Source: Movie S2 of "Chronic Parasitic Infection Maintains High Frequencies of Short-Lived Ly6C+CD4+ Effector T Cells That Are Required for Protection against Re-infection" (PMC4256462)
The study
The authors ask which kinds of CD4+ T cells from mice with a healed but persistent Leishmania major skin infection act when the parasite is met again. They sort T cell subsets from these mice, transfer them into recipient mice and challenge the ear skin with the parasite.

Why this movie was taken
It is one of a pair, each following a different transferred subset by two-photon imaging of the ear dermis in living mice after challenge. Here the donor cells are CD4+CD44+CD62L− T cells carrying GFP (green); the companion movie uses CD62L+ central memory cells. Red is L. major expressing RFP; blue is the two-photon second harmonic signal from the tissue. Single panel, maximum intensity projection, Gaussian filtered. 70 frames, about 1 min apart, over 69 min by the printed clock; playback 600×. Scale bar 50 µm. The time between challenge and imaging is not stated.

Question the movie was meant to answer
Are transferred cells present at the challenge site, and how do they behave there over time, including in relation to the parasites?

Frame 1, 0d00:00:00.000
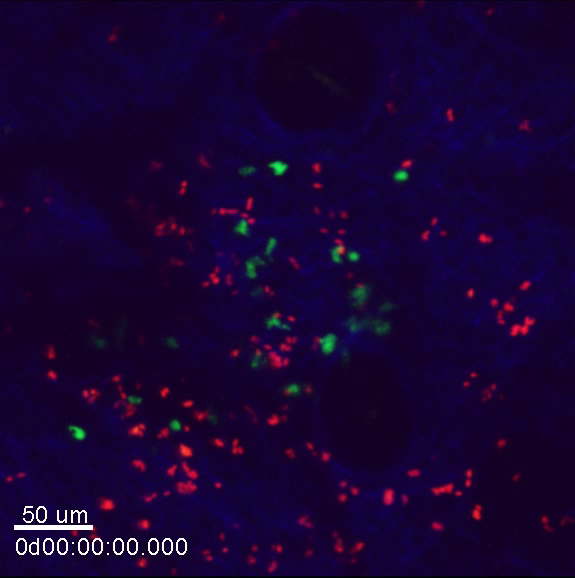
This is the dermis of a living mouse ear: collagen, reported by second harmonic signal, surrounds two round signal-poor spaces, probably hair follicles, and the skin holds RFP-expressing *L. major*. Leishmania lives mainly inside phagocytes such as neutrophils, monocytes and macrophages. These host cells are unlabelled, but the parasites' grouping into tight clumps about the size of one cell suggests that many are intracellular.

The GFP cells are transferred CD44+CD62L− CD4+ T cells. Without CD62L they enter lymph nodes poorly, and in other work such effector-type cells can move from blood straight into inflamed skin. Those specific for the parasite can recognise its peptide on MHC class II and release IFN-γ, which drives infected phagocytes to kill and in other work acts up to about 80 µm from the contact (PMC8172142). The markers select activated cells, not parasite-specific ones, and in other work Th1 cells enter infected skin whatever their specificity (PMC10730873). The movie tests whether they reach the site and whether they patrol, stop or gather near parasites.

They have already arrived: twenty or so T cells lie in the dermis, mostly between the follicles and toward one side, while parasites extend well beyond them. Some are compact and rounded, others irregular or elongated, as crawling cells often are, though one frame cannot show movement. Several adjoin parasite clumps, yet other clumps have no T cell nearby. Because depth is projected, overlap does not prove contact, and GFP reports neither antigen recognition nor cytokine release.

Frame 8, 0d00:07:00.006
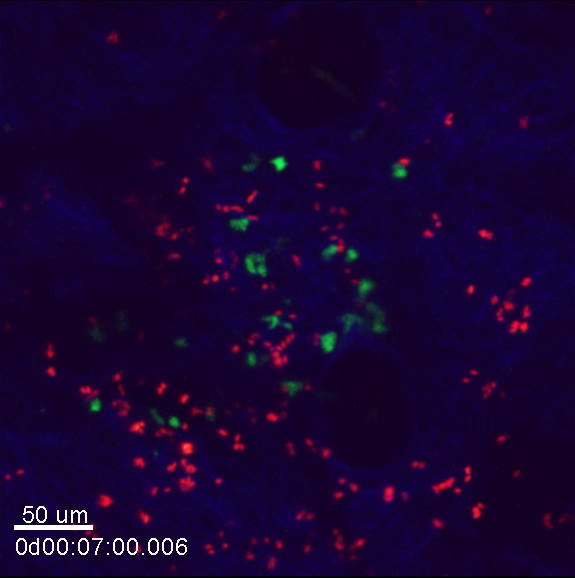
The T cells now show two behaviours: most stay in place while a few crawl. At the edge of the group, one rounded T cell wanders within about 7 µm for three minutes, then turns and speeds up, crawling roughly 25 µm in four minutes to end beside a parasite clump. A second passes from one clump toward a nearly stationary T cell, stretching out as it arrives. These changes of direction and shape indicate active amoeboid crawling. The approach could be chemokine-guided, but one path cannot separate that from random search.

Most cells between the follicles keep their positions while changing outline, including several beside parasites. They are probably probing or held by adhesion; antigen-dependent arrest is possible, but some with no visible parasite alongside also stay put. Two neighbouring T cells have drawn together, at least in projection.

The parasite clumps largely keep their arrangement, so any infected host cells are moving little. No clear parasite loss appears, and seven minutes is probably too short for IFN-γ-driven killing.

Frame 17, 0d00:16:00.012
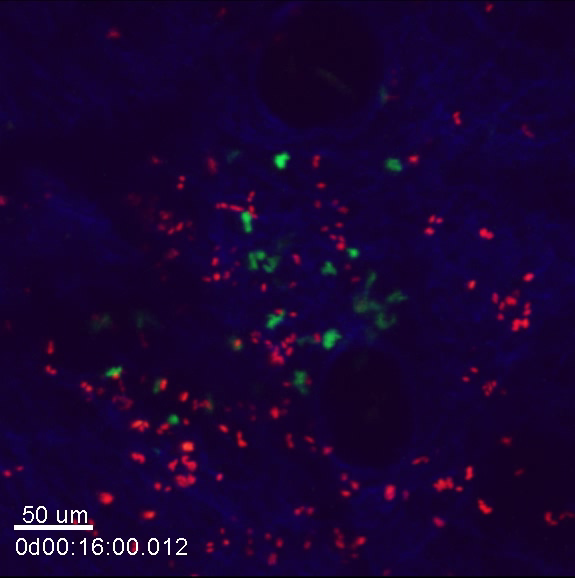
The T cells are making brief, shifting encounters with parasites, and even those that seemed parked keep remodelling. The crawler at the edge of the group leaves its first clump, passes across a second and stretches out, ending beside another parasite about 25 µm from its start. The T cell that had joined a stationary neighbour separates again and moves to a different parasite, so that pairing was transient. A third shifts roughly 10 µm and then overlaps a parasite for several minutes. Such touch-and-go movement fits effector cells sampling infected hosts, probably pausing where adhesion or antigen holds them, though projection cannot confirm contact.

A faster mode also appears. A dim T cell skirts the upper follicle, covering about 50 µm along its edge in five minutes at roughly 10 µm/min; a T cell then comes back along the same edge past dim parasites, probably the same cell after a turn. Its speed suggests scanning without antigen-dependent braking.

Encounters also end: near the upper follicle, one T cell and its adjoining parasite draw apart, with both shifting, and between the follicles another backs about 12 µm off the parasite it had adjoined. Most T cells there stay local while extending and retracting lobes, so they are anchored but motile rather than inert.

Parasite clumps mostly persist, including those visited, so these encounters bring no visible killing yet.

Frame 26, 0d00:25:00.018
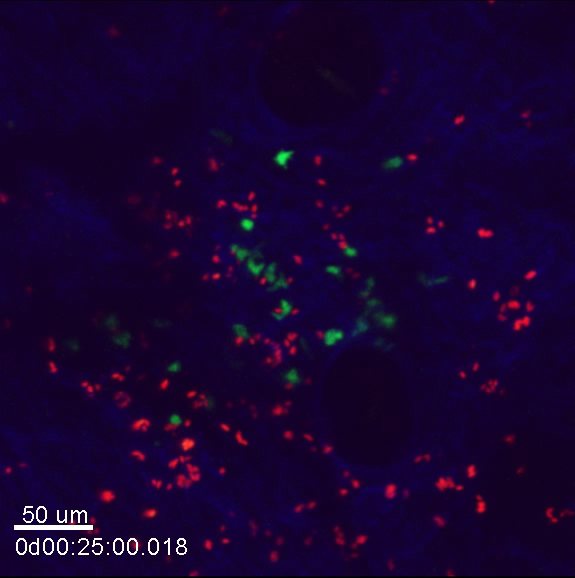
The T cells are becoming more mobile, and several let go of parasites that remain intact. The crawler at the edge of the group heads off about 30 µm, away from the clumps it had visited, and its fading signal suggests that it also moved deeper. Another stretches as it leaves its parasite, which stays put. At the margin of the dim group beside the lower follicle, one T cell extends outward, breaks away and travels roughly 25 µm within about six minutes, then slows.

The fast T cell from the upper follicle does not engage at all: it runs on for some 65-70 µm in seven minutes, passing a parked T cell and its parasite without pausing, then fades. So neighbouring T cells differ sharply, one held and one scanning, perhaps because they differ in specificity, activation or depth.

Leaving is not always final: one T cell separates from the parasite it overlapped, then returns beside it within minutes. Another stays local but reshapes around its parasite.

Between the follicles, a ring-like T cell cluster opens into a chain over the last few minutes, so the cells were loosely associated rather than locked together. Most parasite clumps persist, giving no evidence of killing so far.

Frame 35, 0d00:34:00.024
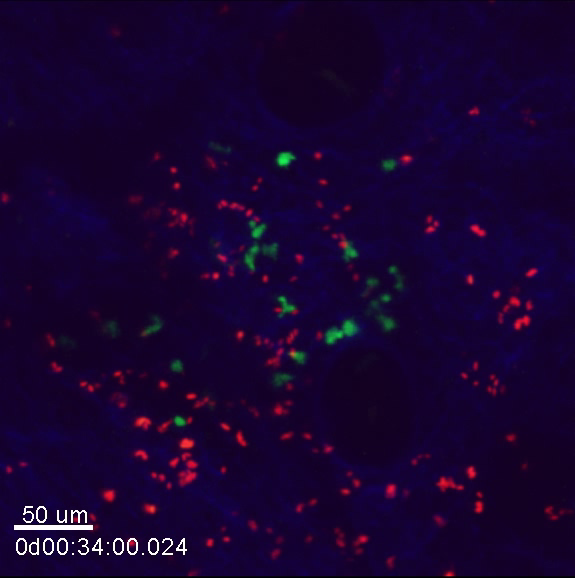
The T cells keep sampling, and one now passes right through an infected patch. It leaves its parasite between the follicles, stretches as it crosses a neighbouring clump, then rounds up and emerges on the far side, roughly 40 µm away. At about 5 µm/min, including its slow start, this is active crawling. The parasite it left and most of the clump remain, so passage brings no visible killing.

Other T cells stay engaged: one holds a branched shape between two parasites throughout, fitting adhesion or antigen-dependent arrest. The chain of T cells contracts away from parasites at its lower end and regroups, while a cell beside the lower follicle comes alongside a bright neighbour and stays for several minutes.

The cell that had broken away from that follicle's group appears to turn back, so its departure was probably local search rather than exit. Far from any visible T cell, a parasite shifts about 10 µm, probably carried by a motile host phagocyte.

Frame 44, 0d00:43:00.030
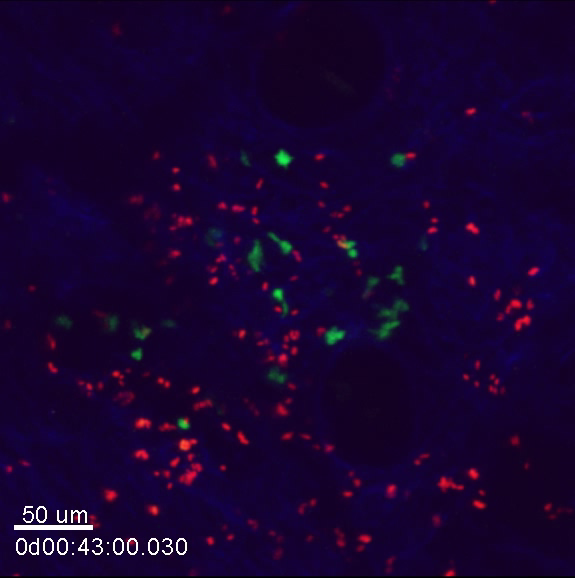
The T cells keep trading places between parked and crawling states. Beside the lower follicle, the pair breaks up: one cell stretches along the follicle edge into the neighbouring T cell group, while its partner stays near a parasite. The cell overlapping the infected patch nearby withdraws, elongates and fades, probably moving deeper. Another crawler covers about 25 µm, roughly half of it in a two-minute burst that peaks near 11 µm/min, then slows near a T cell that overlaps a parasite.

Even engaged cells repolarise. The branched T cell keeps its arms between two parasites for several minutes, then draws into a rounded body with a tail, still beside them. A member of the contracted chain elongates and ends by another parasite. In contrast, one small T cell farther out holds its position at a parasite, fitting stronger adhesion or antigen-dependent arrest.

Parasites largely persist where T cells have visited. One compact clump away from the main T cell group spreads by roughly 10 µm, more likely through host-cell movement than killing.

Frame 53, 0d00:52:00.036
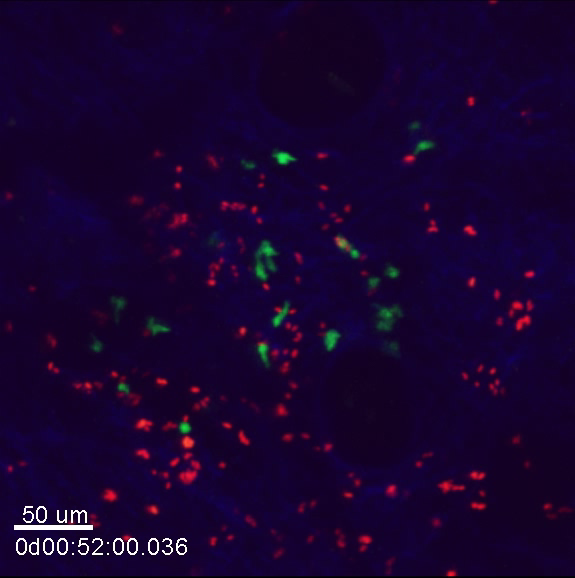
The T cells are still alternating between holding and moving on, and contrasting encounters happen side by side. Near the upper follicle, one cell stretches across its parasite and its body passes to the other side, about 19 µm from its start, with a tail still trailing back toward the intact parasite. A dim T cell from near the group beside the lower follicle meanwhile runs about 75 µm in nine minutes, slipping past several parasites and that same pair before slowing, a second example of fast scanning. At the outer edge, another lingers for three to four minutes, then crawls about 26 µm in five, overlapping one parasite on the way, before stopping at the edge of the next.

Elsewhere contact looks sustained. Between the follicles, one T cell lies over a parasite for this whole interval, beside a parked neighbour; this prolonged overlap fits a stable conjugate with an infected phagocyte, though projection cannot prove it. The small round cell farther out barely moves, strengthening the case for sustained arrest; antigen is a plausible cause, but adhesion is not excluded.

The tailed cell slides its bulk forward between two parasites, so repolarisation led to a short step rather than departure. Two cells above it join into an arch, then bunch together. A dim cell below brightens as it moves along the infected patch, probably rising into better focus.

Parasites in that patch spread slightly but largely persist, which fits host-cell reshaping more than killing.

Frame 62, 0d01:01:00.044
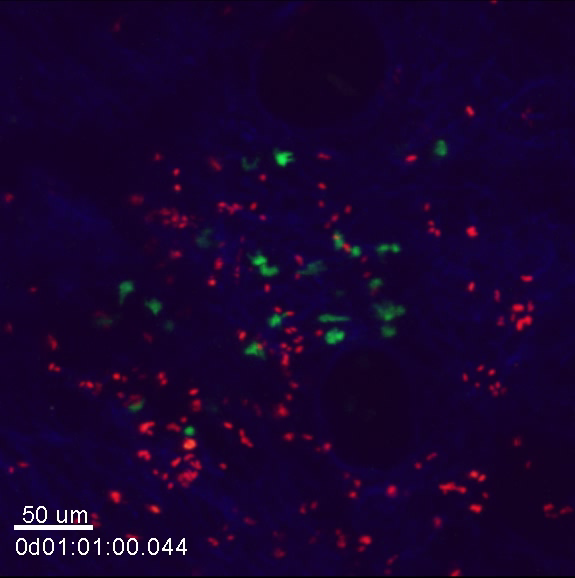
The T cells redistribute in short crawling steps while some stay engaged with parasites. Between the follicles the arch comes apart: one T cell stretches away over about four minutes, then dims and slows beside another parasite roughly 25 µm off, probably moving deeper, while the remaining T cells contract in place. The T cell that lay over a parasite through the last interval slides past it after a few more minutes and reaches a second parasite, so even a long hold can end with the parasite intact. A cell from the group beside the lower follicle then extends toward a nearly stationary T cell and ends as a thin rod alongside it. Such polarised shapes fit active crawling, perhaps guided by collagen fibres.

Near the upper follicle, the T cell that had crossed its parasite draws in its tail, moves another 12 µm and rounds up about 20 µm from it. In the outer patch, another overlaps a host-cell-sized ring of parasites, slips off, then circles it and flattens into a crescent along its far edge, staying within about 10 µm throughout, as if probing an unlabelled infected host cell. The small round cell still barely moves, again fitting arrest.

Parasites in the patch beside the lower follicle rearrange toward a line, with shifts of no more than about 7 µm, probably as phagocytes reshape; most visited parasites persist, so local killing remains unshown.

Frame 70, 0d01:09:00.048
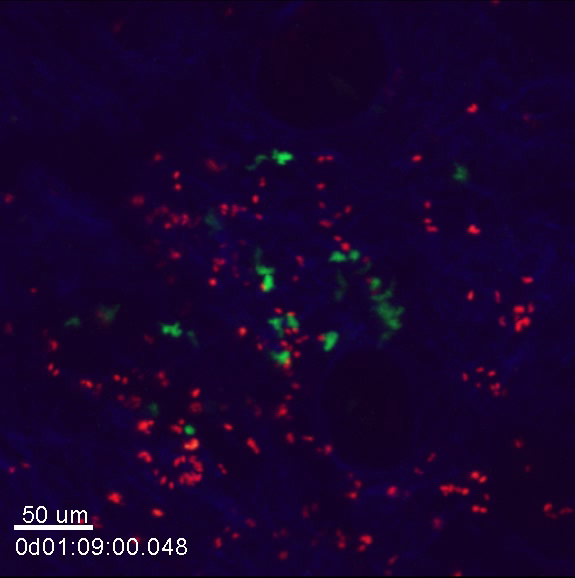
The T cells now re-engage an infected patch as others drift off, so the redistribution seen earlier was local. The rod-shaped cell leaves its stationary neighbour and covers about 22 µm in three minutes, then slows and compacts against parasites between the follicles, next to the T cell that had stayed there. Another abandons its parasite and enters the patch's lower end, about 17 µm away. Fast travel followed by slowing fits search and capture by adhesion or antigen, perhaps aided by local chemokine, though two arrivals cannot prove recruitment.

The crescent rounds up and crosses back over its parasites for about three minutes before moving off, ending about 15 µm from their centre; it had stayed with them for roughly a quarter of an hour, longer than the passing encounters seen earlier. The cell near the upper follicle creeps another 20 µm away and dims, probably moving deeper, while an elongated cell streams into the group beside the lower follicle. The small round cell still holds by its parasite.

Over 69 minutes these effector-type cells mix three states: long arrest, slow local sampling and occasional fast transit. RFP signal fades only modestly, and nearly as much far from T cells as near them, so no local killing shows. In immune mice, IFN-γ-dependent immunity cuts parasite burden about fivefold by day 4 (PMC8483310), so a loss within an hour would not be expected.

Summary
Transferred CD44+CD62L− CD4+ T cells work in infected skin by crawling among host phagocytes; as known from other work, the parasite-specific ones recognise peptide on MHC class II and release IFN-γ. At 0 min about twenty already lie in the dermis, mostly between two probable hair follicles and to one side, among widespread RFP *L. major*. By 7 min most stay local while changing shape, and a few crawl. From 16 to 25 min, cells make brief encounters with parasites, leave and sometimes return, while a dim one runs past at about 10 µm/min without stopping. By 34 min one has passed through an infected patch, covering roughly 40 µm at about 5 µm/min. Between 43 and 61 min cells alternate between holding and bursts of movement: one lies over a parasite for over ten minutes, another circles a parasite ring, and a second fast cell crosses the field. At 69 min some have re-entered the infected patch while others drift away. Three T cells hold position throughout, ending 2-9 µm from where they began. Parasite clumps rearrange but largely persist; RFP signal falls by 15-20%, nearly as much far from T cells as near them, so no local killing is apparent.

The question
The movie clearly answers whether the transferred cells are present: GFP T cells share the dermis with parasites from 0 to 69 min. It partly answers how they behave. They show long arrest, slow local sampling and fast transit, with no general convergence on parasites. More than half lie at a parasite during the first 14 min and mostly about a third to a half later, whereas chance placement in the same neighbourhood gives about a quarter to a third. Maximum projection cannot prove contact, and neither label reports antigen recognition, cytokine release or parasite viability. IFN-γ can act up to about 80 µm from a contact in other work (PMC8172142), so a parasite need not be touched to be affected. Recruitment happened before filming, so its timing and route are unknown. The companion field with central memory donor cells shows a single, nearly stationary GFP cell, which fits fewer cells there, but one field each cannot show which subset recruits better or controls the infection.

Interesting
1. Most T cells keep to one territory, while the large parasite cluster toward the open side and those below the lower follicle have no T cell alongside at 0, 34 and 69 min; only occasional fast or drifting cells go outside it. Local vessel exit, chemokine or retention could explain this. The pattern is fairly certain in this field, the cause unknown. Label vessels, image larger volumes and block chemokine receptors.

2. One T cell below the upper follicle stays put throughout with no parasite directly alongside, another holds close to a parasite, and fast cells pass parasites without stopping. In other work parasite-specific Th1 cells arrest more than non-specific ones in infected skin, though both enter (PMC10730873), so mixed specificity is one explanation; presentation by uninfected cells or adhesion could also hold a cell. Confidence is moderate, since dim or deeper parasites may be missed. Use a calcium or Nur77 reporter, MHC class II blockade and T cells of irrelevant specificity.

3. Parasite clumps loosen and rearrange, as in the patch beside the lower follicle and a ring-like clump at 69 min. Host-cell reshaping is likely; passage between host cells is possible, and in other work it occurs directly, without a detectable extracellular stage (PMC10443809). Confidence is low; label phagocytes and add a viability reporter.

